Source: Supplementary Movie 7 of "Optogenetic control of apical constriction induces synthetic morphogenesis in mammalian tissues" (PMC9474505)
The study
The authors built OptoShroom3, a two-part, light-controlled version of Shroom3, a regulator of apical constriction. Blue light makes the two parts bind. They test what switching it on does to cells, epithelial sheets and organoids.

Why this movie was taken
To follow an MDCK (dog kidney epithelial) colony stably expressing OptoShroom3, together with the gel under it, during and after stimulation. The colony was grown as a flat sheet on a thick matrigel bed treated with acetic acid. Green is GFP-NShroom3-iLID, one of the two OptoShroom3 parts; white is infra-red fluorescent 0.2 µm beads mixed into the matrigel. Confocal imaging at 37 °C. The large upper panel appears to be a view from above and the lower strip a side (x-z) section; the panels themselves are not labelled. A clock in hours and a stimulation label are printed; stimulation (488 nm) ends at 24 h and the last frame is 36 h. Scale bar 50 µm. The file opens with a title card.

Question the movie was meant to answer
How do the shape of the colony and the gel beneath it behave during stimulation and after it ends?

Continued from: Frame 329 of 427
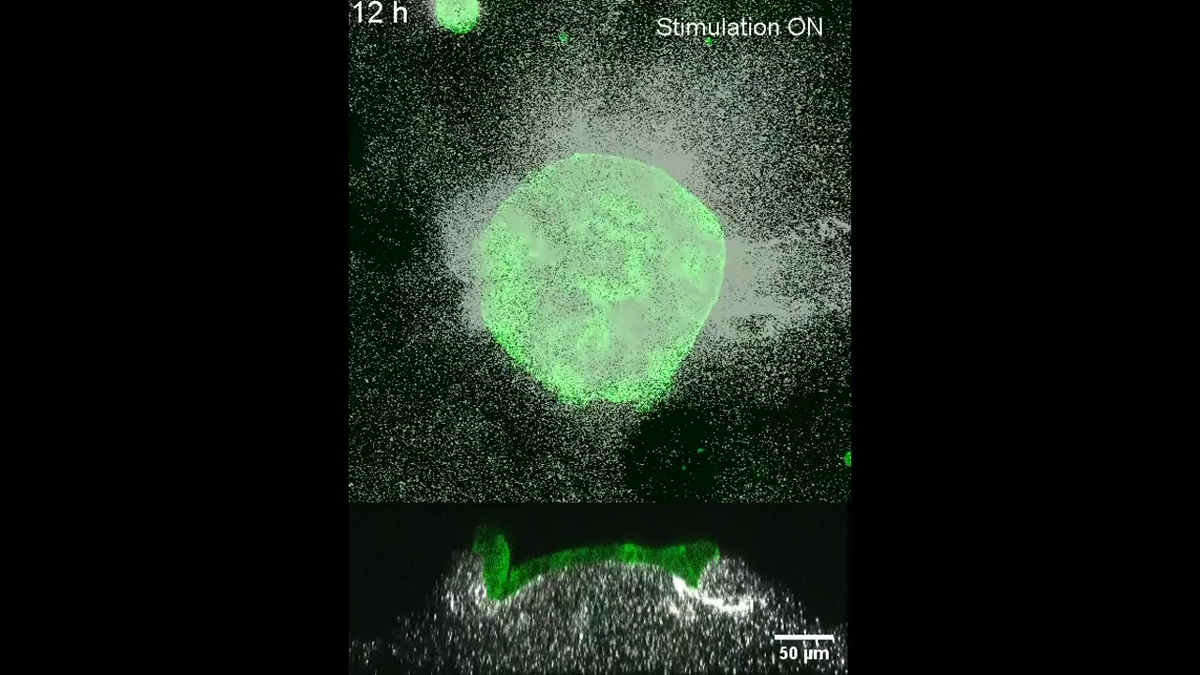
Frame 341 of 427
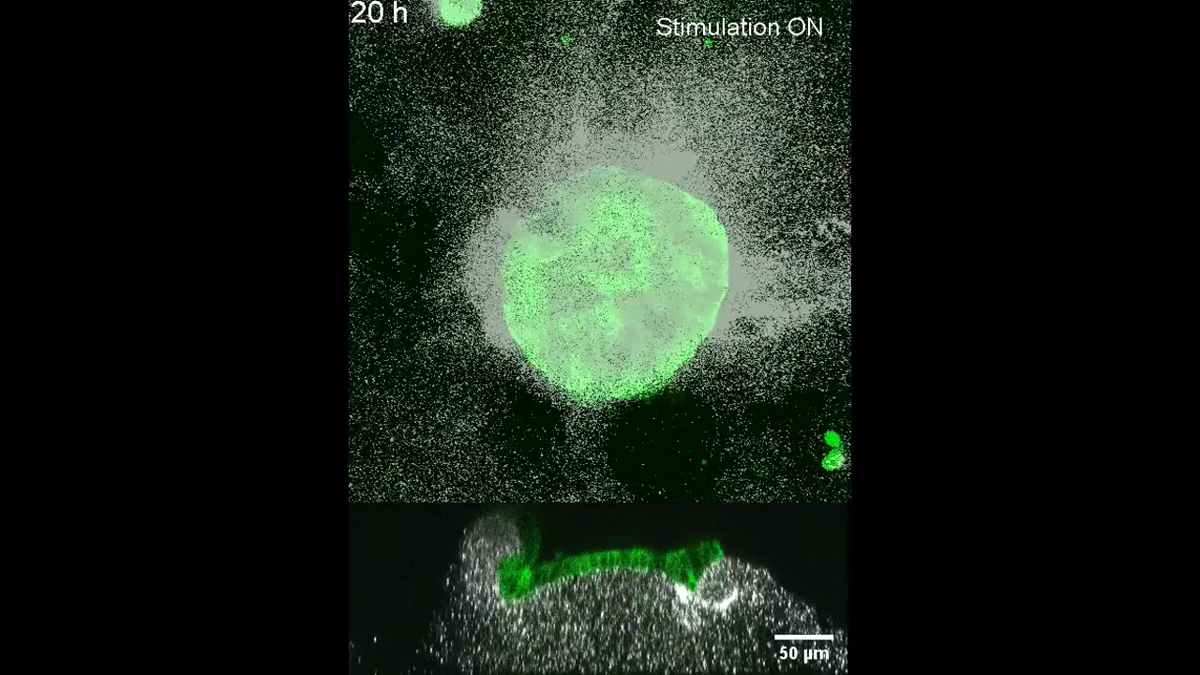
The clock and label show that this is again the replay of 12–20 h of stimulation, so it gives no independent confirmation. It does suggest that the two margins deform the gel differently.

On the grooved side, cells and matrix move inward together: the groove advances about 15 µm while the gel lobe behind it rounds up, mostly before 18 h. At the opposite margin the colony's edge hardly moves, yet the outer end of the bead tract curls upward and about 10 µm inward, starting by about 14 h. Retreat of the edge therefore cannot explain that cup. Basal cells may be reeling in matrix while the rim rotates in place, or compressed gel may be bulging upward.

Between groove and opposite thickening the sheet shortens roughly 9% and looks slightly thicker, consistent with cells becoming taller rather than leaving. From above, the grooved margin gains a notch beside a dense bead patch, clearest at 20 h, perhaps where the gel lobe rises past a thin or dim part of the fold.

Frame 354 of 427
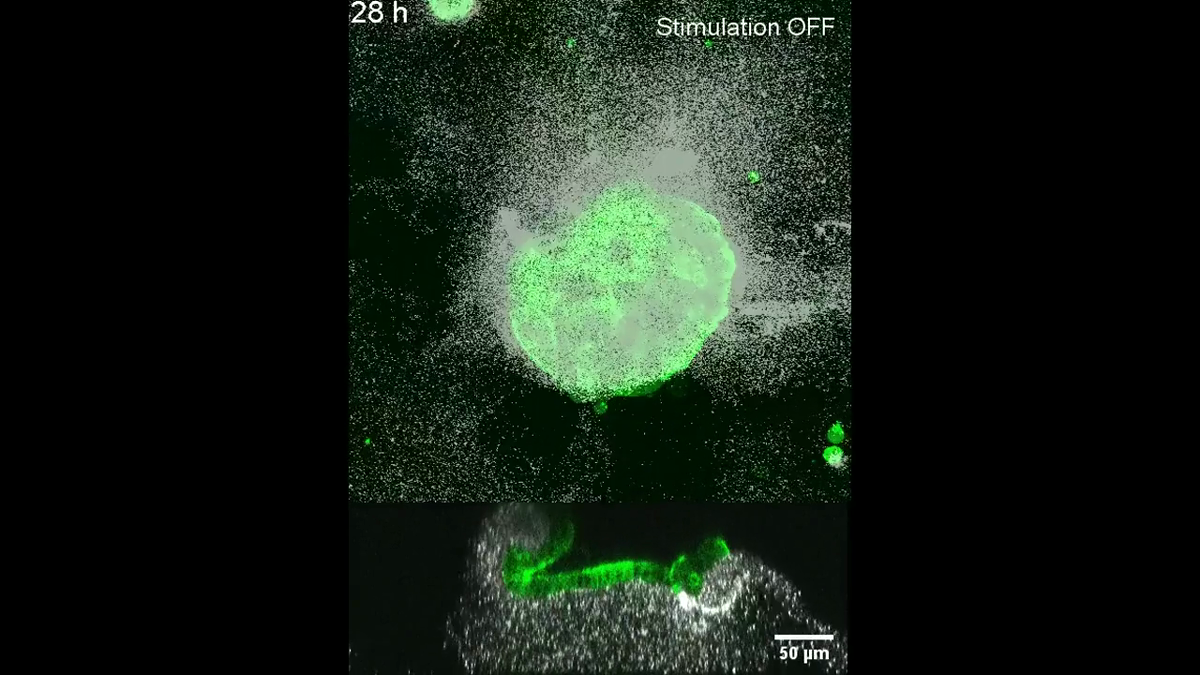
The clock shows this is again the replay of 20–28 h, not a second trial, but it separates changes that began under stimulation from those that followed it. The central epithelium sinks roughly 8 µm, by similar amounts before and after 24 h, and deep gel moves down by about 3 µm of this. A contracting sheet wrapped over a mound presses down on it, so tension between the two anchored margins could be flattening the dome, yet the sinking does not pause when light ends; slow gel creep, displaced gel feeding the lobes, or settling of the whole sample could contribute. The tall fold leans inward both before and after the switch, somewhat faster after it.

Something different happens at the opposite margin after 24 h. The colony edge there becomes scalloped as the rounded bodies grow distinct in section. It also creeps outward by a micrometre or two, but this edge had been creeping outward during stimulation as well. A taut contractile edge tends to be smooth, so scalloping may be local relaxation as ROCK recruitment lapses, although cell rounding or lumen opening could also cause it. If so, lost light-driven tension was not needed to hold the main fold.

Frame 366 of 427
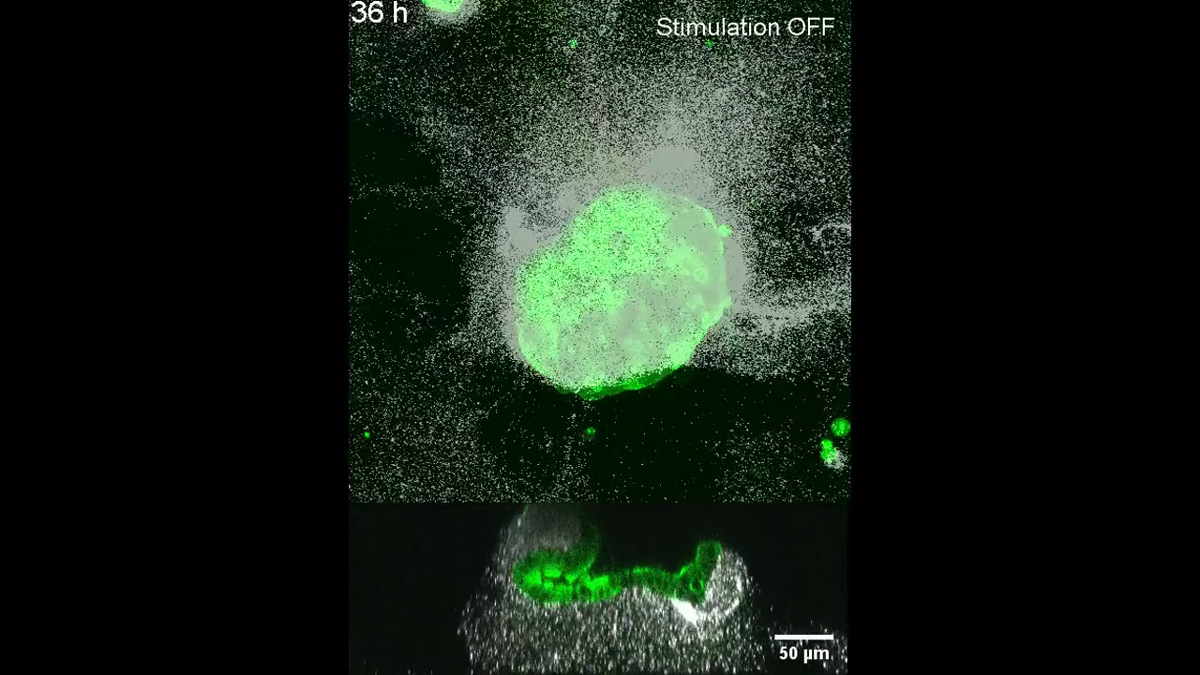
The clock shows this is again the replay of 28–36 h, not a second trial, but it shows the fold taking in sheet from the colony's centre. As the limb advances over the apical surface, mostly by 32 h, cells under it, including part of the bright GFP-NShroom3-iLID patch, become the pocket's floor. That floor sinks and turns apical side inward, while a small gel crest remains under the thinner sheet beyond it.

At the opposite margin, the arched outline beside the ringed body flattens until only a short bright line is left at 34–36 h, and the rim stands up. The colony edge stays scalloped to 32 h, then straightens, while a small rounded body appears at it by 34 h; a loose body seen just outside earlier has faded by then, so it may have settled there rather than been extruded. Any local relaxation was therefore temporary, and endogenous actomyosin probably restored tension without stimulation.

I described the outer gel shoulder as drawing in, but it largely disappears from section between 30 and 34 h while bead-poor ground widens nearby; detachment, degradation or drift out of the section are equally possible.

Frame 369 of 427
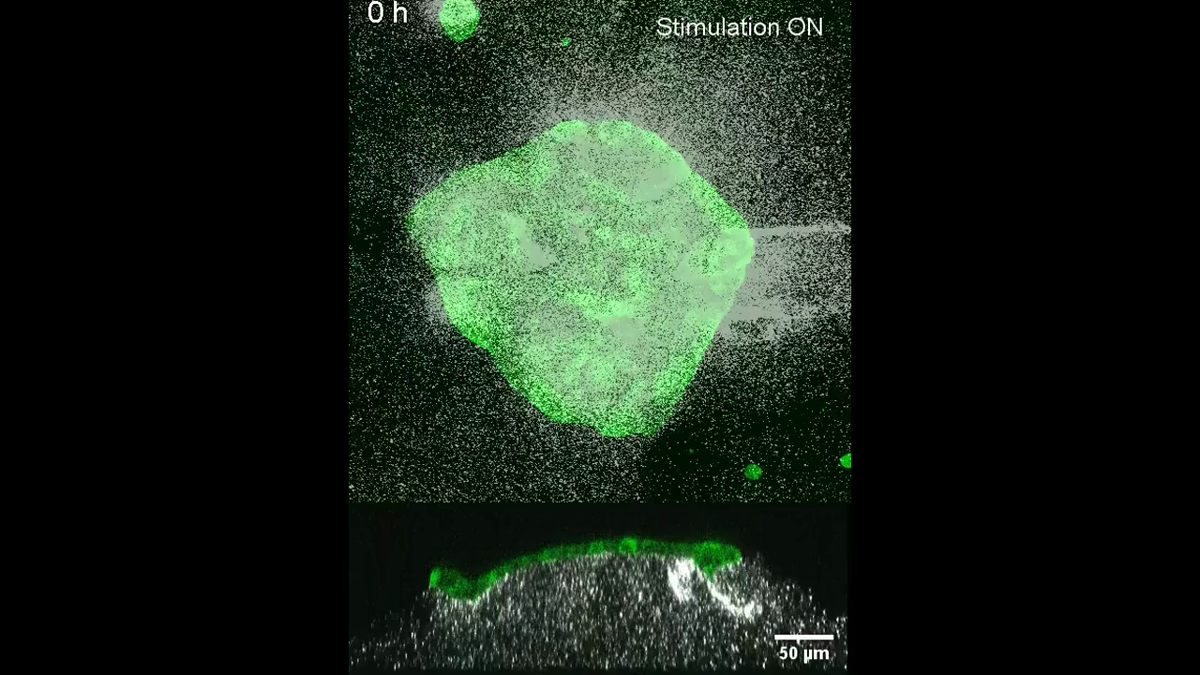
The epithelium has not reopened: the clock is back at 0 h with stimulation on, so the movie has restarted again and still shows no recovery or independent repeat.

Set beside 36 h, this baseline suggests that remodelling reached well beyond the sectioned folds. The colony's outline shrinks by about 38% along one axis and 32% along the other, losing more than half its projected area. Inward movement therefore probably involves most of the perimeter, although the section samples only two margins.

Matrix changes beyond the cells too. Gel that slopes broadly away on both sides at 0 h becomes a steep-sided mass by 36 h, with bead-poor ground appearing outside it. Adherent cells probably gathered matrix beneath and around themselves, as contractile colonies do in other soft gels. Loss is therefore not confined to the outer shoulder I described at the opposite margin. Degradation, or gel sinking below the imaged depth, could also contribute.

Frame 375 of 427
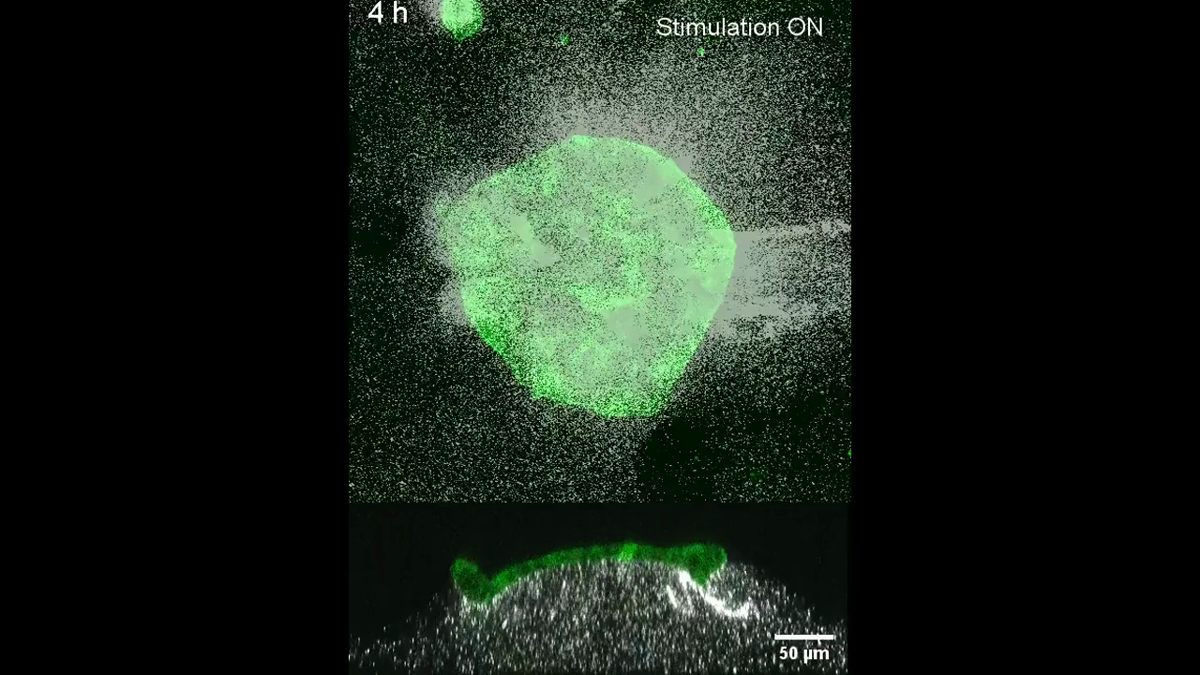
The clock shows a further replay of the first 4 h, not a repeat trial, but it shows the colony edge responding to stimulation. At 0 h the thickened opposite margin carries small rounded, ringed outlines; these are still faintly visible at 2 h and indistinct by 4 h. The edge itself is only slightly scalloped at the start and hardly smoother at 4 h, and it is clearly less uneven throughout than it was at 28 h. It therefore gives little support to reading the scalloping after 24 h as release of a light-driven tension that had smoothed the edge. A curling rim or overlapping dense beads could also hide rounded cells at 4 h.

The protruding corner on the grooved side retreats farthest, about 25 µm, while shallow indentations elsewhere along the perimeter straighten. Tension along the edge would do this, probably through actomyosin linked across neighbouring cells, although contraction across the whole sheet with uneven anchorage could also round the colony. The early narrowing seen in the unstimulated control of Supplementary Movie 6 means that not all of this tension need come from light.

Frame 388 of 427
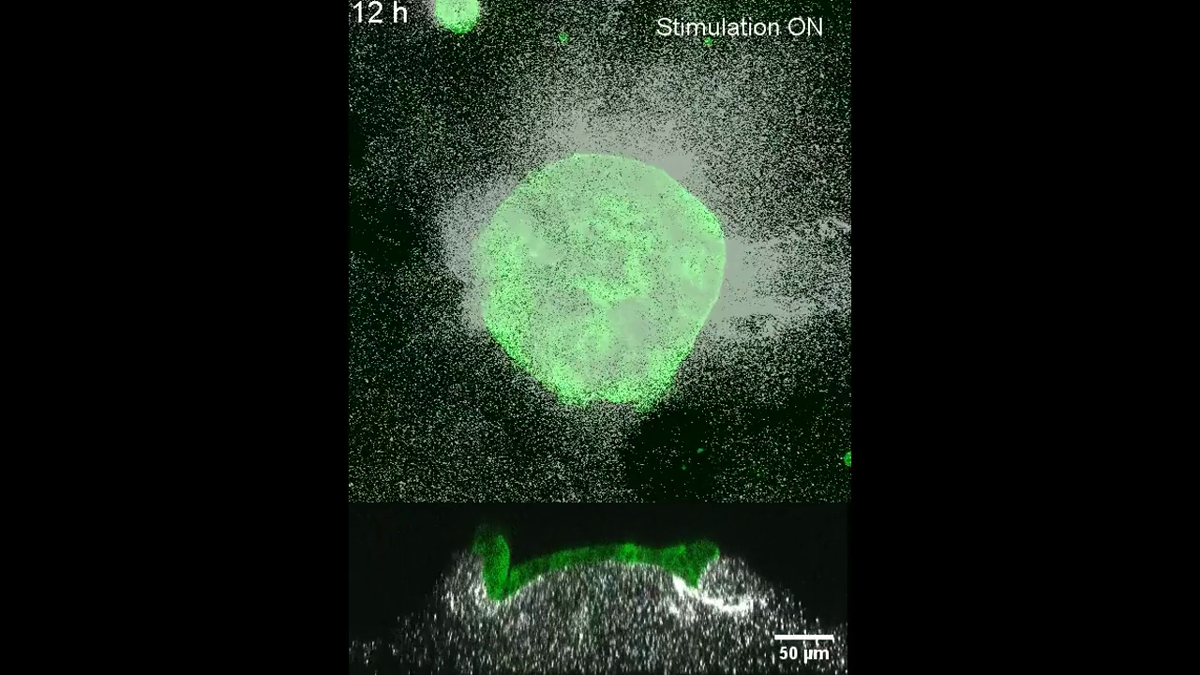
The epithelium keeps drawing inward during 4–12 h of stimulation, and although the clock shows a third pass through the same hours, the view from above shows how unevenly the perimeter yields. The grooved margin retreats about 30 µm, an adjoining edge about 15 µm, and the margin facing the bead-poor ground under 10 µm. That least mobile edge keeps two small corners, and by 10–12 h the stretch between them turns slightly concave. Cells at the corners may still grip the gel while tension pulls in the edge between them, as taut epithelial edges do between anchors in other systems, although tissue tipping upward could also cause this.

Outside the grooved margin, the bead-dense fringe widens although its outer boundary also moves inward, roughly half as far as the cells. The gel is thus probably following the cells only partly, some of it being pulled up behind the rising rim and some lagging as the cells shear or slip over it.

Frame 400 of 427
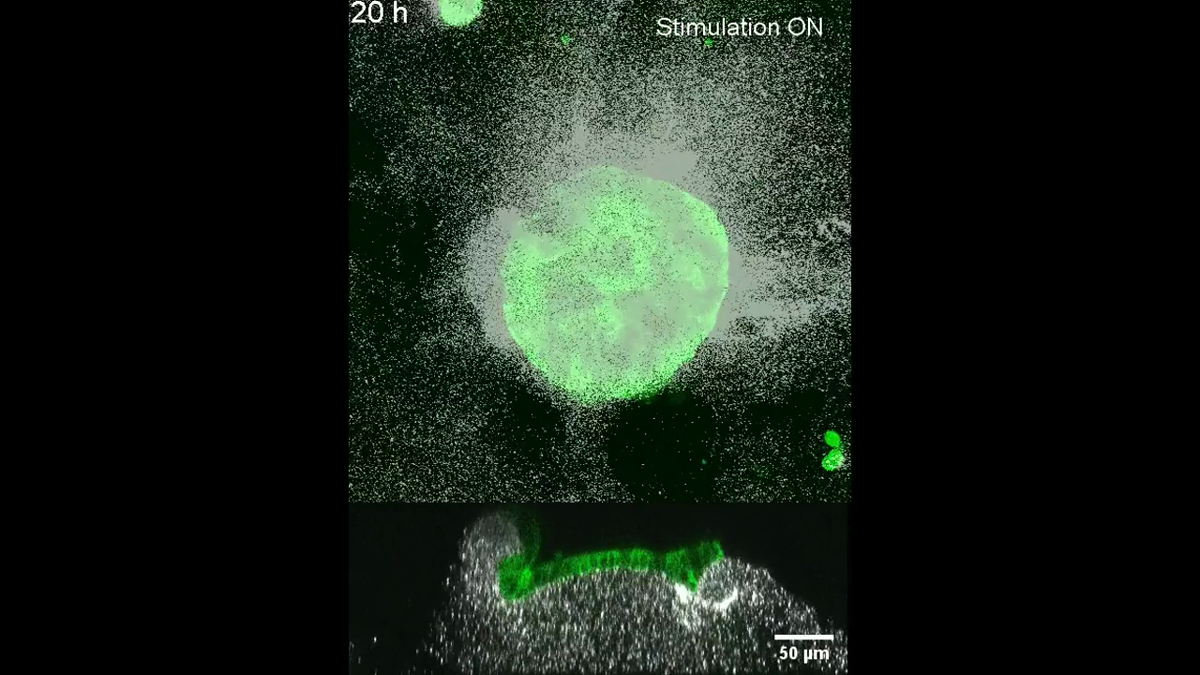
The epithelium is losing one of its local anchors while stimulation continues. This is a third pass through 12–20 h, so it isn't independent evidence, but it helps test the grip I proposed for the two corners facing the bead-poor ground. The corner beside the emptiest gel withdraws about 10 µm, mostly between 14 and 16 h, and the concave edge between the corners straightens and then rounds outward. The other corner persists as a blunt tip to 18 h before softening. Tension would round the edge this way once an adhesion yields, although the corner may instead have tipped upward.

The gel around the persistent tip also changes. By 18–20 h a second bead-poor patch darkens beside it, leaving a narrow bead-rich strip leading away from the tip. Cells there may be holding matrix in a strained tract while gel on either side is gathered in or sinks, but strip tension is not measured.

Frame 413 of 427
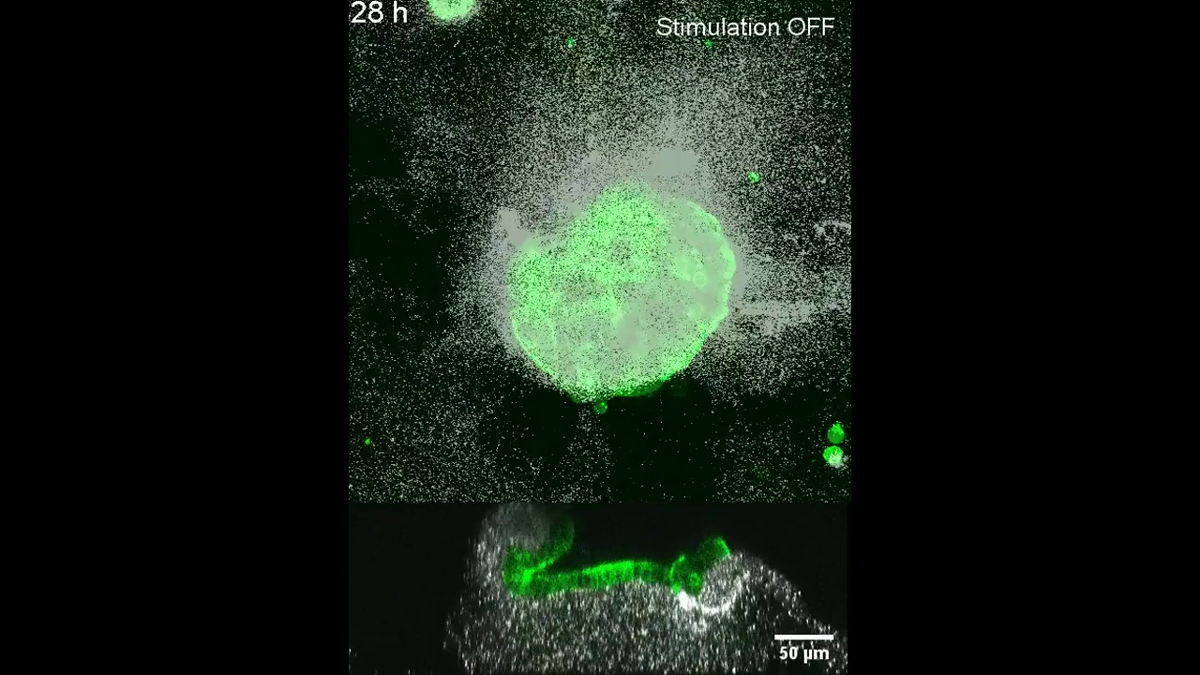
The epithelium appears to be losing contact with matrix at the edge facing the bead-poor ground, and the loss begins before stimulation ends. This third pass through 20–28 h is not independent evidence. The two empty patches draw together at the persistent tip between 20 and 24 h, thinning the bead-rich strip, and the tip tapers to a point, so my earlier "softening" of that corner was temporary.

By 26 h a small body protrudes at the tip, over the head of the strip. By 28 h it is rounder on a narrower neck and lies at the strip's side, some 12 µm from its middle. It may be a cell still gripping matrix while its neighbours retreat, but its position beside the strip fits extrusion or a large bleb at least as well.

Beside it, a dim crescent of GFP-labelled tissue widens over bead-poor ground, mainly from 24 h. Marginal cells probably overhang gel that has been gathered in or has sunk, although slight outward spreading as tension eases is possible.

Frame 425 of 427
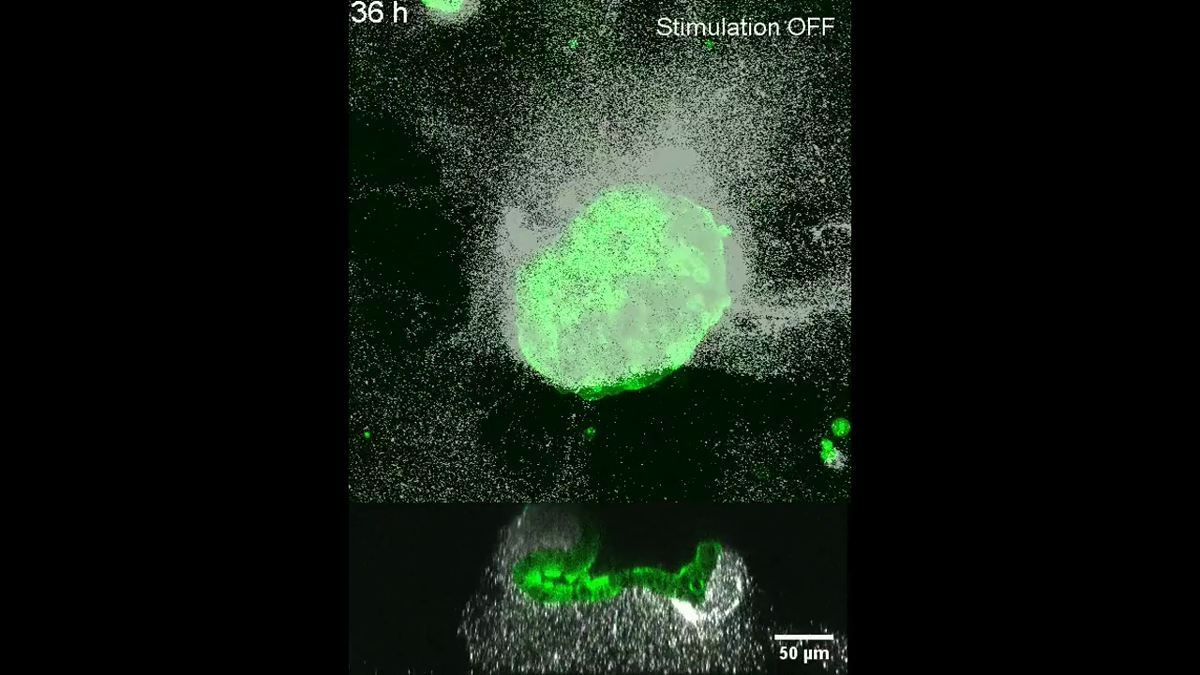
The epithelium is shedding the small body at its persistent tip, and the body's path argues against a simple tear under tension. This third pass through 28–36 h adds no independent evidence, but it does follow the body. At 30 and 32 h the body lies over the bead-rich strip, on a neck that narrows. By 34 h, if it is the same one, it has swung about 15 µm along the edge, slightly nearer the colony and beside the strip, with at most a faint link. By 36 h it is free, roughly 20 µm farther out but still about 15 µm to one side of the strip, while the edge it left is blunt. A cell gripping strained matrix should stay with the strip and spring along it, so an extruded cell, shed fragment or loose body drifting away is more likely. Its release therefore does not show that the colony was still pulling on matrix hours after stimulation ended.

Losing this contact doesn't unfold the sheet. The far-side pocket keeps closing, so this tip was evidently not essential for holding the shape. The dim marginal crescent persists as a continuous edge, suggesting that neighbouring cells remained joined as the body left.

